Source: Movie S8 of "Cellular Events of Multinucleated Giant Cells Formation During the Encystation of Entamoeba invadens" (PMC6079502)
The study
The authors put trophozoites (the motile, single-nucleus stage) of the reptilian parasite Entamoeba invadens, strain IP-1, into a diluted, glucose-free medium that induces encystation. Besides cysts, rare multinucleated giant cells (MGC) appear in these cultures; the authors film their behaviour.

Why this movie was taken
It is one of a set of live recordings of MGC and the cells around them. It is transmitted light on an inverted microscope, a single grey panel with no fluorescent marker visible. For live imaging, cell aggregates were dispersed with galactose and the culture diluted. Related recordings were made with cells compressed between slide and cover slip; whether this one was is not stated. Scale bar 20 µm. No clock is printed and the frame interval is not given. The picture borders differ slightly between first and last frames, so the file may join more than one clip; this is unsure.

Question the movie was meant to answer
How do the giant cells change shape and position over time, and how do the neighbouring smaller cells behave, if they respond at all?

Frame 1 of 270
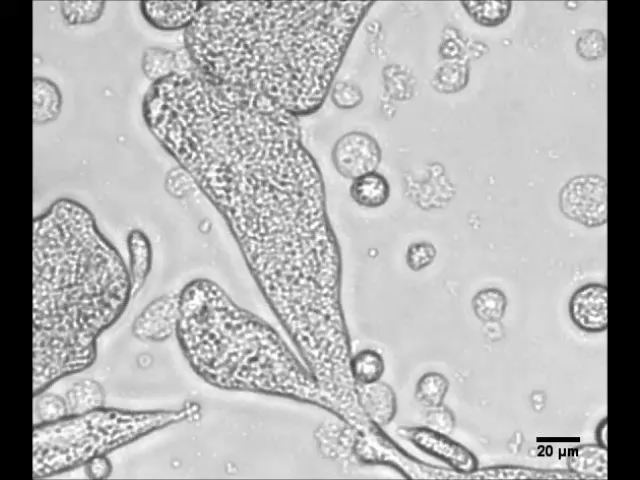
*Entamoeba invadens* is a crawling amoeba that responds to starvation by rounding up and building a chitin-walled cyst. In these glucose-poor cultures a few cells instead become multinucleated giants, and the movie asks how they move and whether smaller neighbours react. In *Entamoeba* generally, an actin-myosin cortex contracts and pressurises the cytoplasm, which pushes out a broad front or blebs while the rear narrows into a uroid, the contractile tail.

Several giants are spread here among cells roughly 15-20 µm across. The central one is about 170 µm long, packed with granular cytoplasm and abutting another giant. It tapers to a stalk shared with a shorter, blunt lobe; this could be one branched cell, two cells fusing or an incomplete division, and a still frame cannot decide. Another giant narrows to a knobbly tip that resembles a uroid. Nuclei cannot be resolved, so multinucleation rests on the study's identification.

The small cells are in mixed states. A club-shaped one with a thin tail lies against the left giant and another elongated one lies near the stalk, both probably motile trophozoites. Dark-rimmed round cells may be encysting, though no wall is demonstrated, and pale granular ones are perhaps dying or lysed. Elongation suggests that the giants are polarised, but movement and any response remain to be seen.

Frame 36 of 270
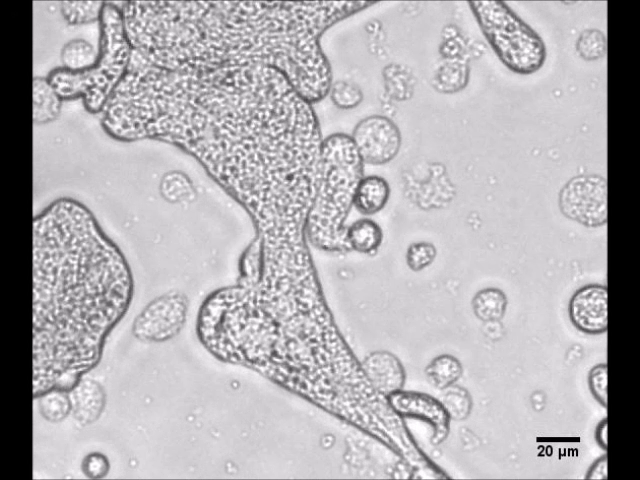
The central giant and its blunt lobe now behave as one mass of cytoplasm. The cleft between them persisted through most of the interval, then filled quickly as granular cytoplasm moved in with no visible boundary. A single branched cell fits best, though late fusion remains possible. Meanwhile the upper body spread against the neighbouring giant and the middle thinned to a waist, probably because cortical contraction drove cytoplasm toward both ends.

The tapered cell at lower left crawled away with its knobbly tip trailing, supporting a uroid. The left giant stayed put, so elongation and large size do not predict speed.

The tailed small cell left that giant, crawled across to the central one and wedged beside its waist. A larger granular amoeba climbed the opposite flank, and a dark-rimmed round cell moved up with it, probably pushed or stuck to it. The hooked cell still touches the stalk. Attraction, adhesion or chance encounter could explain these contacts; none of these cells visibly fused.

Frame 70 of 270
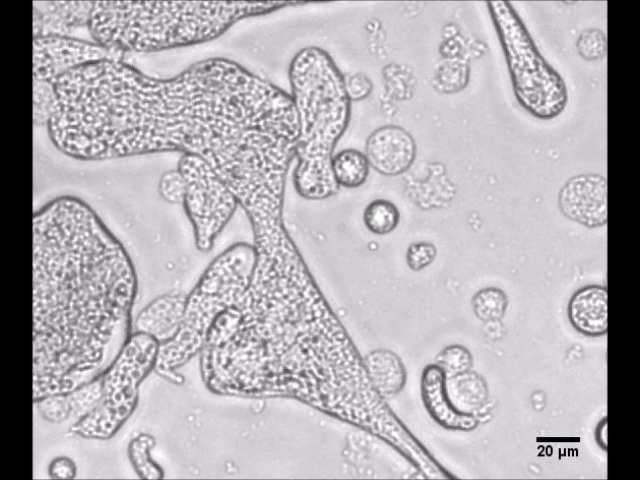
Mobile amoebae are now converging on the central giant. The granular amoeba on its flank crawled up and squeezed between the two giants, leaving the round cells behind, so any adhesion to them was weak. A second arrived near the stalk and followed the same flank to the upper body, displacing round cells; the hooked cell left the stalk as it passed. Others came past the left giant, and late in the interval two lay against the opposite side, around the waist.

Meanwhile the giant extended its upper arm, the neighbouring giant drew away, and the waist narrowed steadily from about 23 to 13 µm. It had already reached about 15 µm before these later amoebae touched it, so cortical contraction and opposed traction from the two ends probably stretch this bridge unaided. Incomplete division remains possible: fluid from the furrow of dividing *E. invadens* drew 37% of tested amoebae, and such "midwives" help cut the bridge, although in *Dictyostelium* chance contact and cortical flow explain midwives better than chemotaxis (PMC6562445). Recruitment is plausible here, but the tailed cell left, and following surfaces or chance could also explain the arrivals. The bridge is intact, with no clear fusion.

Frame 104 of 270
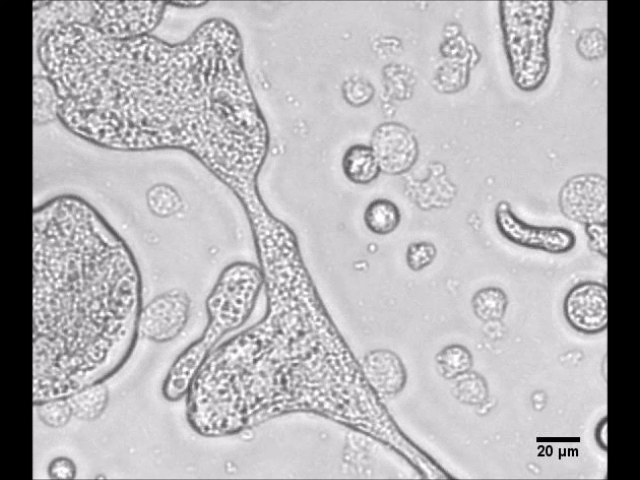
The central giant is being drawn out between its two ends, and its bridge keeps thinning. The upper body pulled back and pushed up a blunt lobe while the lower lobe extended the other way. The narrowest part fell from about 13 to 8 µm and now lies just beneath the upper body. Opposed traction and cortical contraction probably act together; the shoulder below the waist may be cytoplasm displaced from it. The bridge still holds, so stretching of one cell and incomplete division both remain possible.

The small amoebae visit without staying. The one on the outer flank left early. In the cleft, traffic ran both ways: amoebae first climbed past the waist, and one left beneath the upper body. A second then turned round, slid back down the waist to the lower lobe and crawled away trailing a uroid. A third, which had started to leave, also turned back and followed; it is now beside the lower bridge, with none at the narrowest point. Their outlines blurred against the giant but separated again, so that was overlap, not fusion. Other amoebae, including the hooked cell, moved elsewhere without turning toward it. The reversals fit either guidance along the giant's surface or weak attraction, and midwife-like pushing during a visit cannot be excluded.

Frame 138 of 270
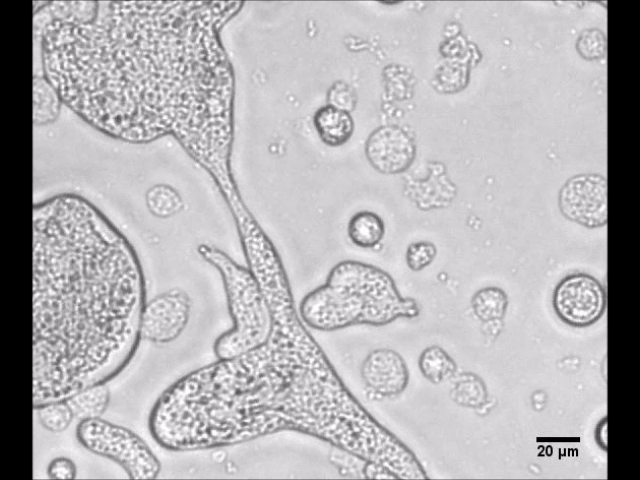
The giant's bridge is still lengthening and thinning, from about 8 to 5-6 µm at its narrowest, just below the upper body. Cytoplasm is collecting at the ends: the upper body shifted outward, the lower lobe advanced roughly 15-20 µm, and the stalk beyond it swelled, mostly in the second half of the interval. Opposed traction and cortical squeezing could together explain this, and the earlier shoulder smoothed into a granular spindle within the bridge.

The amoeba in the cleft climbed past the neck and left along the upper body, as an earlier visitor had. Two others then crossed open space to the outer flank; one shoved a dark-rimmed round cell aside and reached the upper body, while the other slid down the bridge. Later arrivals approached from both sides, and one now faces the bridge almost head-on. Such approaches are not surface-following, so either attraction or chance must first bring these cells in. Still, none is wedged at the neck, and the bridge is unbroken.

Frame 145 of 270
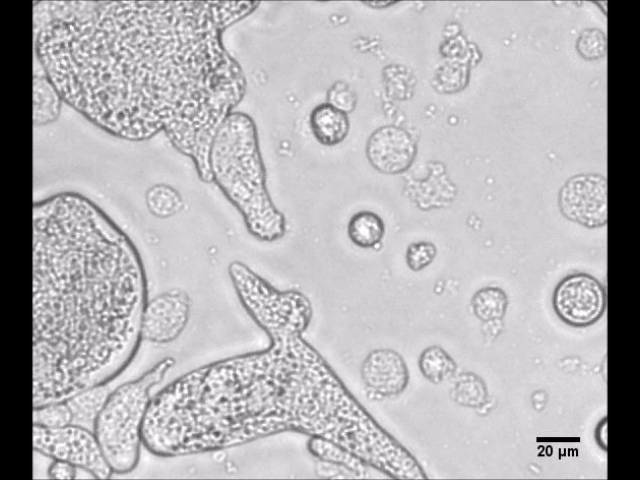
The giant has split in two: its bridge snapped soon after an amoeba reached the neck. The amoeba that had faced the bridge made contact, sent a new front toward the upper body and aligned along the strand, its leading end at the thinnest point. By the current frame the bridge is gone and this amoeba lies against the upper stump, uroid trailing into the gap.

The break was abrupt after long thinning. The stumps now lie about 40 µm apart, and the lower one has shortened into a cone with a granular bulge, so the strand was probably under tension and its cytoplasm recoiled. No cytoplasm visibly leaks, suggesting that both membranes resealed quickly.

The timing strengthens the midwife interpretation, with pushing or crawling traction perhaps delivering the final strain, but one coincidence cannot exclude spontaneous rupture. The cleft-side amoeba had already left along the lower lobe. The earlier stretching ended in cytoplasmic division, though how nuclei were shared remains unseen.

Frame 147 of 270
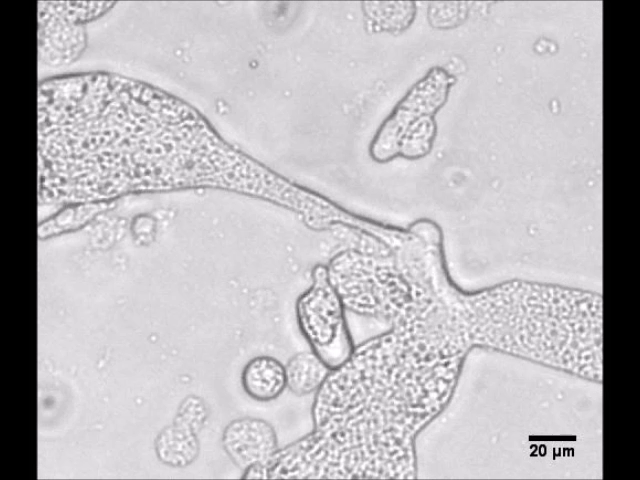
The recording has cut to a different giant, confirming that the file joins clips, so whether the two separated pieces stay apart or rejoin cannot be followed. Nothing here should be read as movement since the last frame.

This giant again appears to be drawn out between opposed masses. A body about 50-55 µm across tapers into an arm roughly 10 µm wide and narrower near its end, where it meets two broad, granular lobes. The arm's straight, taut outline suggests traction from both ends, but whether its cytoplasm is continuous across the pale junction, or two cells merely touch there, is unclear. A smooth, clear bulge at the junction could be a bleb or new pseudopod pushed out by cortical pressure.

A granular lump fills the angle between arm and lower lobe. Its free edge is sharply outlined but it has no clear boundary toward the junction, so it could be a wedged amoeba or a lobe of the giant itself. A small amoeba is certainly at this site: it presses its clear, blunt end against the lower lobe, its knob pointing away like a uroid, and another crawls in the open space nearby. This resembles midwife behaviour, but only their movements can show whether they were recruited or help sever the arm.

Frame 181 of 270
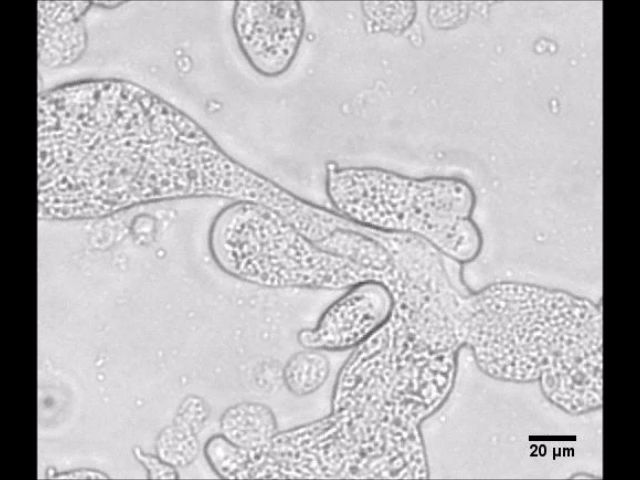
The giant is redistributing its cytoplasm while its arm holds. The granular mass under the arm swelled from about 35 to 75 µm long, extending back along the arm toward the upper body and merging with the junction without a visible boundary. It is therefore probably the giant's own pseudopod. The clear bulge flattened into a broad, thin front, and the outer lobe rounded up behind a slight neck, perhaps through cortical contraction. The junction now looks more like continuous cytoplasm than two touching cells.

Small amoebae keep visiting. One crossed open space straight to the junction, touched it, then turned and left along the outer lobe. A larger one later travelled down the arm and now covers its junction end, uroid trailing. The knob-tailed amoeba swung its front into the cleft and has stayed pressed there, so contacts vary in duration. Direct approaches fit attraction, but the early departure and intact arm mean that contact alone does not sever it.

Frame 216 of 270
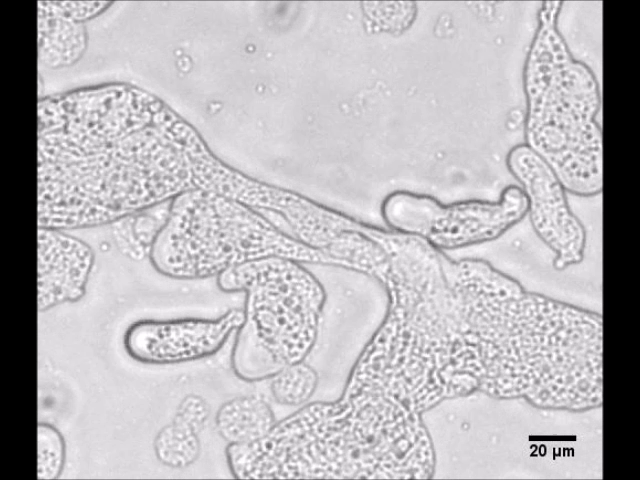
The giant is consolidating at its outer end, not dividing there. The neck to the outer lobe, about 20 µm wide earlier, broadened to roughly 45-50 µm as granular cytoplasm filled in around the thin, clear front, mostly late, so it was not a division furrow. The arm stays unbroken and its upper edge taut. Beneath it, the granular pseudopod advanced another 25 µm to meet the upper body, drawing its own base into a thin stalk. A sharper edge now separates it from the arm, so a separate overlapping cell is again possible.

Amoebae keep turning over. One crossed open space, met the arm head-on, then followed it to the outer lobe and left. In the cleft, a larger arrival pressed against the long-resident knob-tailed amoeba, which turned and crawled out, knob trailing; the newcomer overlapped the giant, then backed out without fusing. Another has just reached the junction front-first. Repeated direct arrivals support attraction, but these visits have not severed the arm.

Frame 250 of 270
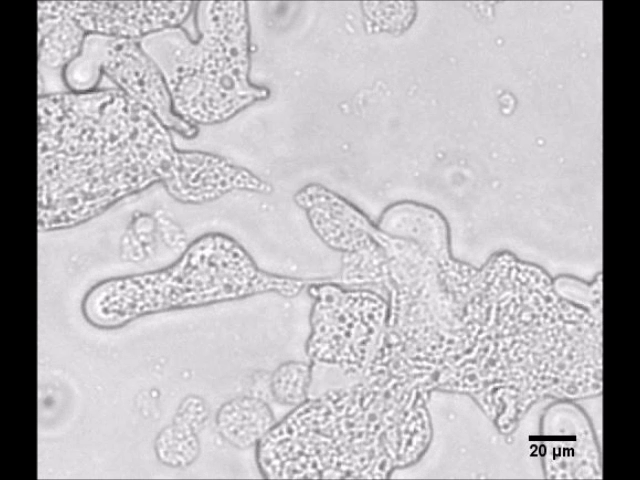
The giant has divided again: its arm snapped late in the interval, and the granular lobe beneath is pulling away too. That lobe slid free of the arm and upper body and crawled about 30 µm outward behind a clear front, stretching its base into a fine thread that still tethers it to the junction. This fits a piece of the giant pinching off.

The amoeba at the junction travelled up the arm's outer edge onto the upper body, its uroid still at the arm's root when the arm broke. Another entered the cleft, wedged between arm and stalk, and bowed both apart while the arm thinned from about 8 to 3 µm. It had moved off the arm and across the stalk by the last image before rupture, some 25-30 µm from the thinnest point. By the current frame the arm's stumps are about 12 µm apart. The upper one tapers, and the outer one ends in a granular swelling that the arm already carried.

The wedged amoeba may therefore have helped to strain the arm, but it was not at the neck when it parted, so traction from the diverging ends is at least as likely to have caused the final break. In *E. histolytica*, bridges also part with or without helper cells (PMC2659751). The junction's clear bulge began growing before rupture, so recoil alone cannot explain it.

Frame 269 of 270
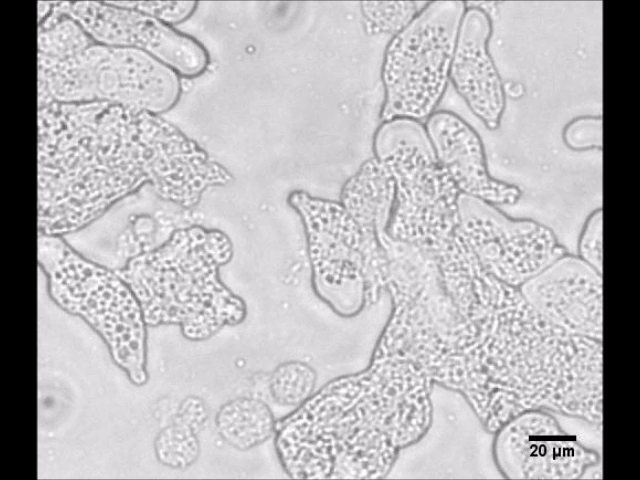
The giant's granular lobe is now free. The thread that tethered it vanished as the amoeba in the cleft swept up through its path. Here the amoeba reached the thread itself, so direct pushing is plausible, although the diverging lobe also strained the thread. The fragment drew its tail in, hardly advanced afterwards and became lobed, first at its former tail and then on several sides, probably as cortical contraction lost a single direction.

The arm's stumps moved from about 12 to 50 µm apart. The upper one slowly shortened and broadened, while the outer piece's clear bulge advanced roughly 35 µm and filled with granular cytoplasm, so it was a working pseudopod.

Amoebae kept arriving after separation: one crossed open space to the outer stump, and others gathered along its lobe without visible fusion. Any attraction is therefore not limited to an intact bridge. The pieces have not rejoined, which supports division, but nuclear sharing remains unseen.

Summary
The giant cells behave as large, contractile amoebae whose parts pull against one another until a bridge of cytoplasm breaks. No clock is printed, so times are frame numbers; each recorded image is shown about twice, and every break falls between two successive images. In the first clip (frames 1-145), the central giant filled its side cleft by frame 36, then drew cytoplasm to its two ends. Its bridge thinned from about 23 µm to 13 µm (frame 70), 8 µm (frame 104) and 5-6 µm (frame 138), and snapped by frame 145, leaving stumps about 40 µm apart.

By frame 147 the file had cut to another giant. Its outer lobes consolidated while its arm held through frame 216. The arm snapped late before frame 250, and a granular lobe lost its thread by frame 269. Opposed traction and cortical contraction probably supplied the tension, and no cytoplasm visibly leaked. Small amoebae visited throughout. One touched the bridge just before the first break and one swept across the thread at the third; at the second, the amoeba that had bowed the arm had already moved off it. No piece visibly rejoined another in the recorded time, and no small cell clearly fused.

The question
The movie answers the question partly. It answers shape and position clearly: giants extend lobes, stretch bridges and separate (frames 1, 104, 145; 216, 269), although one neighbouring giant hardly moved. Motile small cells crawled to the giants, sometimes across open space (frames 104-138, 181, 216), and were at or near the bridges around the breaks (138-145, 216-250, 250-269). Round and pale cells were mostly passive.

This fits the midwife-assisted division the authors name in the movie's title, but many visits severed nothing and long thinning came before rupture, so neither attraction nor mechanical need is proven here. Help is not essential in general: in a companion recording (Movie S5) a giant's bridge parted with no amoeba touching it, and in *E. histolytica* 14 of 40 divisions used helpers while 18 of 40 bridges broke unaided (PMC2659751). Nuclei are unresolved, so true multinucleation and nuclear sharing are not shown.

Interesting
1. Amoebae kept gathering at the outer stump after the arm broke (frames 250-269). Damaged or newly resealed membrane, or the giant itself, might release an attractant. Confidence is low to moderate, because crowding could explain it. Fluid from the furrow of dividing *E. invadens* drew 37% of tested cells, whereas *Dictyostelium* midwives ignored such fluid and seem to be carried by cortical flow after chance contact (PMC6562445). Approach angles could be compared with random walks, and fluid from freshly severed giants offered through a micropipette.

2. The tethered lobe crawled behind one clear front, but once free it hardly advanced and grew lobes, first at its former tail (frames 250-263), before any amoeba touched its body, and then on several sides (265-269). Tension may help keep one leading edge. Confidence is moderate for the change and low for the cause, since an amoeba cut across its thread and another later pressed on it. Laser-cutting tethers while imaging actin and myosin would test this.

3. Division sites lay along irregular, branched bodies rather than at a central furrow, and the one fragment fully in view was much smaller than what it left. Division may follow tension, not nuclear position, so pieces could inherit unequal numbers of nuclei or none. Confidence is moderate for the irregular site and low for nuclei in these cells, although *E. histolytica* does divide into multinucleate and anucleate daughters (PMC2659751). A live DNA stain and tracking of each piece's survival and encystation would test it.

